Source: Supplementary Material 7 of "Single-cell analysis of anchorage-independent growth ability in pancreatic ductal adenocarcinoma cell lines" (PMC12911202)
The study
The authors place single cells from eight human PDAC cell lines, five epithelial-type (PK-8, PK-45P, PK-59, PK-1, T3M-4) and three mesenchymal-type (PANC-1, KP4, MIA PaCa-2), into non-adhesive microwells and track each cell by time-lapse to assess growth without attachment.

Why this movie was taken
It appears to be one of the time-lapse recordings of a single cell line. The caption and frames do not name the line; file order hints at a mesenchymal-type line, but this is unsure. No drug treatment or fluorescent marker is described; the image is greyscale transmitted light. One panel shows an array of microwells, each 50 µm in diameter and depth, with holes in the bottom and an MPC-polymer coating that prevents attachment. Cells share medium but are separated by well walls. 10x objective, one image every 15 min; the printed clock runs from 0h00m to 61h00m. No scale bar. Wells that cells left or entered were excluded from the analysis.

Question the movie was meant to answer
What happens to each isolated cell over about 60 h without attachment, and does the number of cells in its well change?

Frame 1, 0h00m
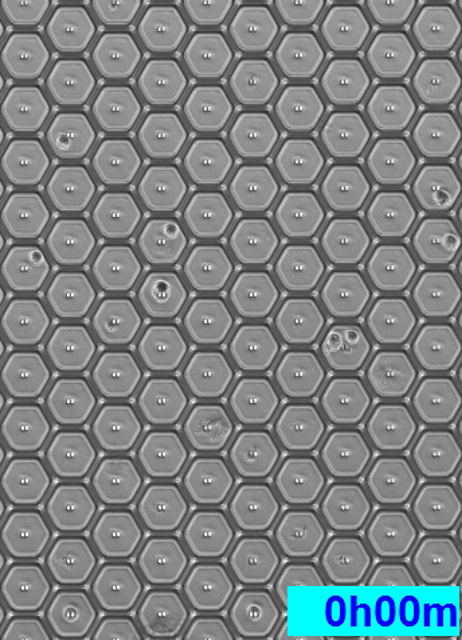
These are human pancreatic ductal adenocarcinoma cells, each confined to a non-adhesive microwell and so cut off from the matrix they would normally grip. In adherent cells, integrins bound to matrix cluster into focal adhesions and signal through FAK, Src, PI3K-Akt and ERK, supporting spreading, cell-cycle entry and survival. In many epithelia, losing that input triggers anoikis, a detachment-induced apoptosis. Carcinoma cells often evade it, for instance through oncogenic KRAS signalling, common in this cancer, or a mesenchymal programme. The walls also block contact between cells in different wells, although the shared medium still carries secreted factors. The experiment therefore asks what each cell can do on its own: divide, persist without dividing, or die.

At the start, the cells are rounded and unspread, as expected when cortical tension is not opposed by adhesion. Roughly nine wells hold cells and most of the array is empty. Nearly all occupied wells contain one cell, but one holds at least two beside some granular material, so it does not start as a single-cell case. Several other wells contain only irregular, grainy matter, probably debris from cells damaged during preparation. The rounded cells have distinct outlines and look intact, but shape alone cannot show whether they are viable or cycling.

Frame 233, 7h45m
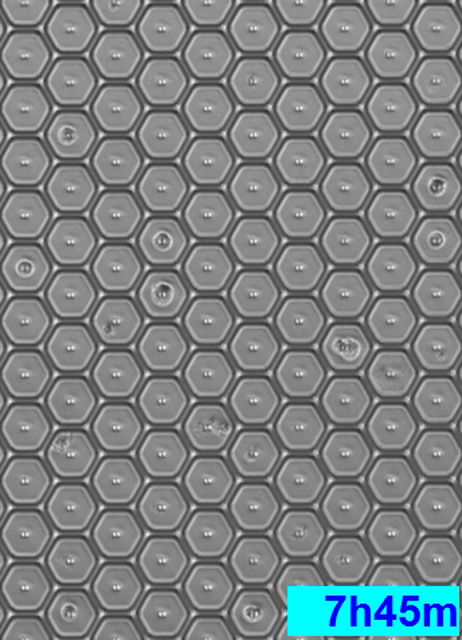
The single cells persist without dividing: all eight singly occupied wells still hold one cell, and none has visibly broken up. Under eight hours is probably well short of a full cycle for these lines, so this doesn't yet separate arrest from slow cycling.

Several cells that began against a wall first slip along it, then reach the well centre, each within one or a few 15-min frames, between about 2h45m and 6h15m. Once over the bottom holes they mostly stay there. With adhesion blocked, this is probably settling or fluid drawn through the holes rather than traction-based migration. The lower of two neighbours at the array's far edge fits that reading: at 3h45m it is teardrop-shaped with its tip toward the holes, and at 4h00m it is round and centred on them. The drop shape is therefore more likely pulling or tilting at the hole than a contractile bleb.

In the two-cell well, the partners are in contact by 1h45m and sit as a compact pair by 7h45m. They differ in size from the outset, the smaller having about two-thirds of the larger one's diameter at 2h30m. Cadherins may hold them, but confinement alone could do so. Granular debris also appears in previously clear wells, so the walls do not stop all loose material.

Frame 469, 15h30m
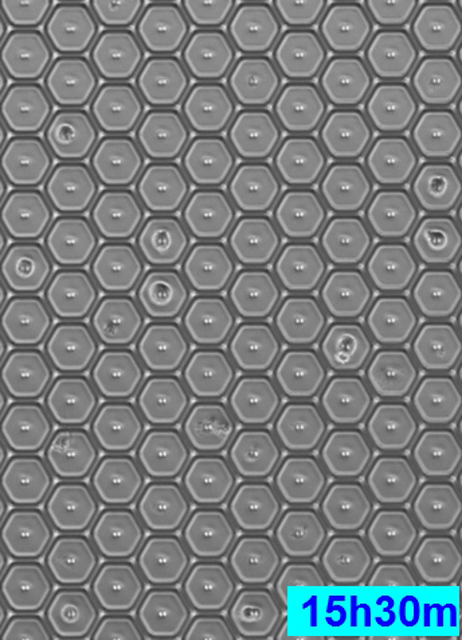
The isolated cells keep surviving as singles: at 15h30m all eight singly occupied wells still hold one cell, with no division or breakup. This shows early tolerance of detachment, but many carcinoma lines take about a day or longer to cycle, so arrest is still unproven.

Several cells keep reshaping. The lower of two neighbours at the far edge of the array stays round until about 14h15m, then carries a pointed protrusion at 15h30m. The upper cell of the interior pair is repeatedly pointed or oval from 13h00m. The cell beside the clock, round until about 4h45m, elongates gradually and is waisted from about 9h00m on, with one lobe resting over the holes; no smooth rounding or sudden split precedes this, so it does not look like a division. Actomyosin contraction and blebbing probably drive the free protrusions, which needs ATP and so suggests live cells, while the holes may shape cells that sit on them.

In the two-cell well, the partners look similar side by side at 10h15m, but the smaller one swings out at 10h45m and is bright and lobed from about 11h15m, shifting around the larger round cell. It was already the smaller partner at the start, so its size alone is no sign of apoptotic shrinkage; the lobes could be blebbing of a live cell or early damage.

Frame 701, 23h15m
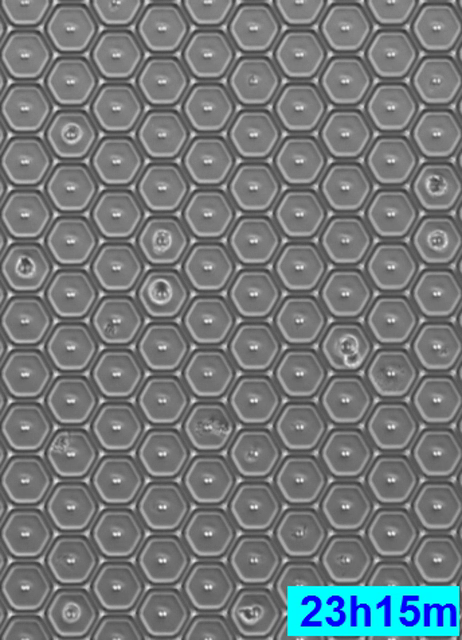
The isolated cells still persist without attachment and without dividing: each of the eight singly occupied wells holds one cell at 23h15m, and none has clearly fragmented. Nearly a day without division begins to suggest slow cycling or arrest, but an unsynchronised cell can still be within a normal cycle. Their shape changes are reversible. The lower neighbour at the far edge loses its point and is round by 18h00m, bulges slightly at 19h30m, then rounds again. Such cycles fit a contractile cortex that blebs and retracts, though tilting remains possible. The single cell beside the clock remains waisted and lobed, so its health is uncertain.

In the two-cell well, the smaller body moves from one side of its partner to the opposite side by 18h45m and back by 23h00m, remaining in contact. By 20h00m it is a smooth round body again, with about the same diameter as in the first hours. It has neither shrunk nor broken up, so it is probably a small intact cell whose earlier lobes were reversible, rather than a dying remnant; adhesion or confinement could keep the pair together.

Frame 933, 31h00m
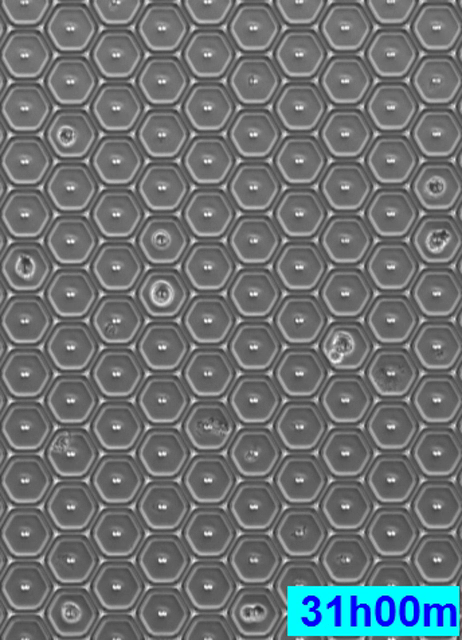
Cells without attachment remain mechanically active at 31h00m, and no singly occupied well shows a clear division. The lower far-edge neighbour elongates at 24h15m to 24h30m, rounds by 25h45m, then becomes irregular again by 31h00m. Its upper neighbour lobes and rounds many times from about 26h onward. The upper cell of the interior pair extends bulges in different directions from 24h30m to 29h30m before becoming compact and round. This repeated, reversible reshaping favours live cortical contraction and blebbing over simple tilting. Known blebs form where the membrane detaches from or ruptures the actin cortex, and retract as a new cortex forms beneath the membrane and pulls it back (PMC4632591), so neither attachment nor cell-cycle progress is needed.

In the two-cell well, the smaller body circles most of its partner while staying in contact, is briefly joined by a third rounded lobe at 27h30m to 28h00m, and is a smooth, dark-centred sphere almost as wide as its partner at 28h45m. The extra lobe vanishes within the hour, so it was probably a bleb, and the smooth outline supports a small living cell. The cell beside the clock stays two-lobed, as it has since about 9h. At 25h00m and 29h00m one lobe swings while the other stays over the holes, so the hole may be holding part of the cell; its long-standing waist cannot be called division.

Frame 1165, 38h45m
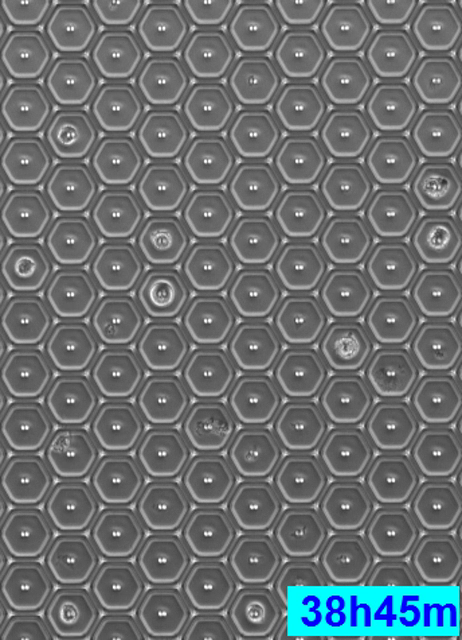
The two-cell well undergoes the most abrupt change. Its smaller member keeps circling the larger one and is still distinct at 38h30m, but one frame later, at 38h45m, the pair appears as one round, grainy body without the large cell's crisp rim. So fast a merger suggests that the small cell has simply moved above or below its partner. Entosis, in which a detached cell pushes into a neighbour using cadherin contacts and RhoA-ROCK-driven actomyosin, is known in other carcinoma cells, but no internal vacuole is resolved here. The coarse texture could also mean that one or both are dying.

The singly occupied wells still show no clear division. The cell beside the clock, two-lobed for more than a day, turns and loses its waist between 36h15m and 38h00m and is one round body by 38h45m. The lobes were therefore probably a reversible deformation, perhaps imposed by the hole beneath it, although two cells drawing together would look alike. At the far edge, the upper neighbour repeatedly lobes and rounds, while the lower rounds by 31h45m and becomes irregular again at 38h45m, consistent with continuing cortical contractility. The lower interior cell stands apart: it is smooth, bright-rimmed and slowly widening. Absence of division beyond 38 hours strengthens the case for slow cycling or arrest without attachment.

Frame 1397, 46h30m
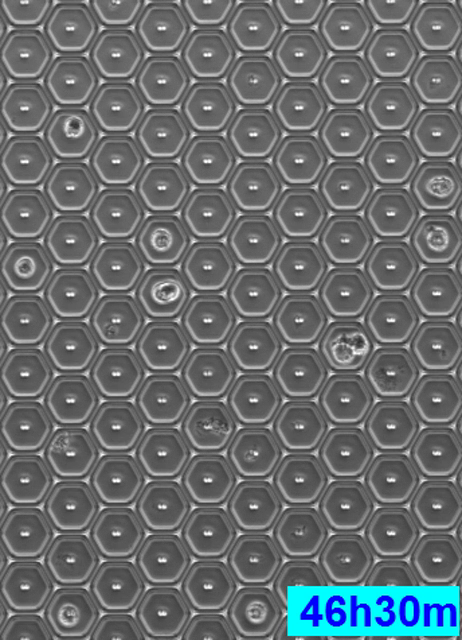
One detached cell divides. The lower cell of the interior pair is a single large, smooth sphere at 42h30m, irregular and drawn out at 42h45m and two bodies at 43h00m. From 43h30m to 44h00m they are two clear spheres of nearly equal size, each about two-thirds of the mother's diameter, tumbling around each other. A long-rounded cell that splits evenly within half an hour fits mitosis followed by an actomyosin ring, whereas a bleb would not be expected to give two equal spheres. A waist persists to 45h15m, and by 46h15m the pair has drawn together into an oval. In detached Ras-transformed fibroblasts, daughters likewise stay in contact because they cannot crawl apart (PMC6702736). Whether the bridge between these two is cut cannot be seen. Detachment therefore does not block entry into division in every cell.

In the two-cell well, the smaller cell stays visible as a lumpy edge on its partner from 39h15m and stands clear by 44h30m, so it was overlapping, not permanently engulfed. From 45h15m to 46h30m it swells into several dark lobes, probably vigorous blebbing. The cell nearest the array's top shifts toward its wall at 46h30m, but it has left and regained its central position many times, so this is drift rather than a new state. The other singles remain undivided.

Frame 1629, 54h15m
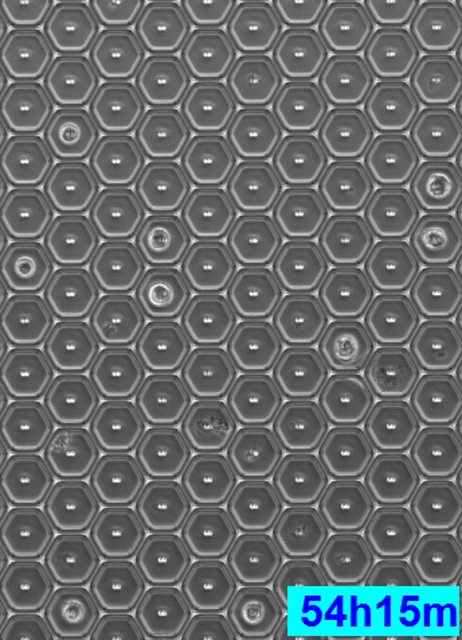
The two-cell well loses a cell across its wall. The small body presses out along the wall nearest the next two wells at 49h00m to 49h15m, leaves only a thin curved trace there at 49h30m, and by 50h15m faint crescents lie on the far side of that wall in the neighbouring wells. They persist to 54h15m. A cell that squeezed over the ridge and flattened on it fits better than lysis, which should leave debris rather than a lasting smooth sheet. Away from the coated floor the cell may have found something to grip, but that is a guess. One cell remains in the well, so its count falls through escape, not death.

The two daughters of the lower interior cell stay compacted. They look nearly round at 47h45m, but a double rim shows two offset outlines, clearest at 50h00m to 50h30m. At 49h00m and 51h00m the bright rim is no wider than one daughter and about two-thirds of the mother's diameter. One re-fused sphere should be wider, so daughters stacked along the line of sight are more likely than a failed division, although a binucleate cell cannot be excluded.

The upper far-edge cell largely stops lobing after about 49h and becomes rounder and wider; its lower neighbour keeps reshaping. None of the eight original singles has been lost, which favours tolerance of detachment with little proliferation.

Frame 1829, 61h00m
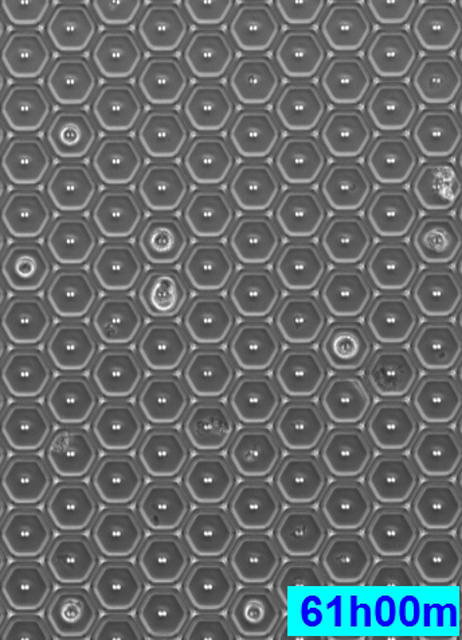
One detached cell transforms in the last frame. The upper far-edge cell has widened by about a quarter since 4h, equivalent to a doubling of volume if it is spherical. It is a crisp, smooth sphere from 59h45m to 60h45m, and at 61h00m it is two bright, irregularly lobed clumps against its wall, joined by a narrow middle. A rounded, enlarged cell splitting within 15 min could be entering a blebbing cytokinesis; in another recording from this study, a cell became a similar bright lobed mass and was two round cells an hour later. Apoptosis remains possible, since caspase-cleaved ROCK1 drives violent blebbing (PMC11139034). The recording stops before the outcome.

The lower interior pair becomes elongated by 58h45m and shows two bodies with a cleft at 59h30m, then is oval and unequally lobed at 61h00m. Seeing two units again supports two daughters that stayed together, though a joined, bilobed cell would look alike. In the two-cell well, one cell regains a clear rim by 57h30m, before a focus shift at 59h30m. Its partner has not returned, and the thin crescent still lies along the neighbouring wall, as expected if it escaped.

The other original singles persist. Over 61 h, detachment was mostly tolerated: one cell divided, and one was dividing or dying as the movie ended.

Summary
Isolated pancreatic cancer cells in non-adhesive wells cannot build focal adhesions. They lose integrin-FAK-Src signalling, which in many epithelia leads to anoikis, although carcinoma cells often evade it. Here, seven of eight initially single cells show no breakup by 61h00m. Many repeatedly lobe and round again, as at the far edge from about 14h30m onward, probably through actomyosin contraction and blebbing; the holes in the well floor also capture cells and may shape them.

The lower interior cell divides. It is one sphere at 42h30m and two nearly equal spheres by 43h30m, which compact into an oval by 46h15m and show two units again at 59h30m. The upper far-edge cell widens, becomes a smooth sphere until 60h45m, and at 61h00m is two bright, lobed clumps, either a blebbing division or death.

In the well that began with two cells, the smaller one circles its partner for two days, then disappears at the wall at 49h30m while thin crescents appear in the neighbouring wells. It probably escaped over the ridge.

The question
The movie answers this partly. Most isolated cells persist without attachment, and at least one of eight becomes two bodies. Comparing 42h30m, 43h30m, 51h00m and 59h30m shows the sphere, the two daughters, their stacked or compacted state, and the two units again. Whether the daughters are fully separated is not visible, so counting outlines at a single time could miss them. The upper far-edge cell may add a second division or the only death, but recording stops. The two-cell well falls outside the single-cell question and would be excluded if a cell left. Eight cells without viability or nuclear markers cannot give a reliable growth rate or distinguish arrest from slow cycling.

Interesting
1. Detached cells keep changing shape for tens of hours, most clearly at the far edge. This could mean sustained cortical contractility without attachment. I am fairly confident of the reshaping, less of its cause. Imaging LifeAct and myosin light chain with ROCK or myosin II inhibitors would test it.

2. The daughters of the lower interior cell separate into two spheres, then draw together until they can pass for one cell. In detached fibroblasts, normal cells stall before abscission and stay bilobed, while Ras-transformed cells divide but remain in contact (PMC6702736); this movie cannot tell the two apart. I am confident of the split, less of its completion. H2B and membrane reporters with z-stacks, followed by re-plating, would count nuclei and cells.

3. The smaller cell of the two-cell well appears to cross the wall at 49h15m to 50h15m and to flatten on the ridge, where its trace lasts to the end. Residual adhesion on the walls may let a cell crawl out. My confidence is moderate, because the trace is faint and unlabelled. A membrane label with confocal imaging of the ridge, and a death dye, would separate escape from lysis.

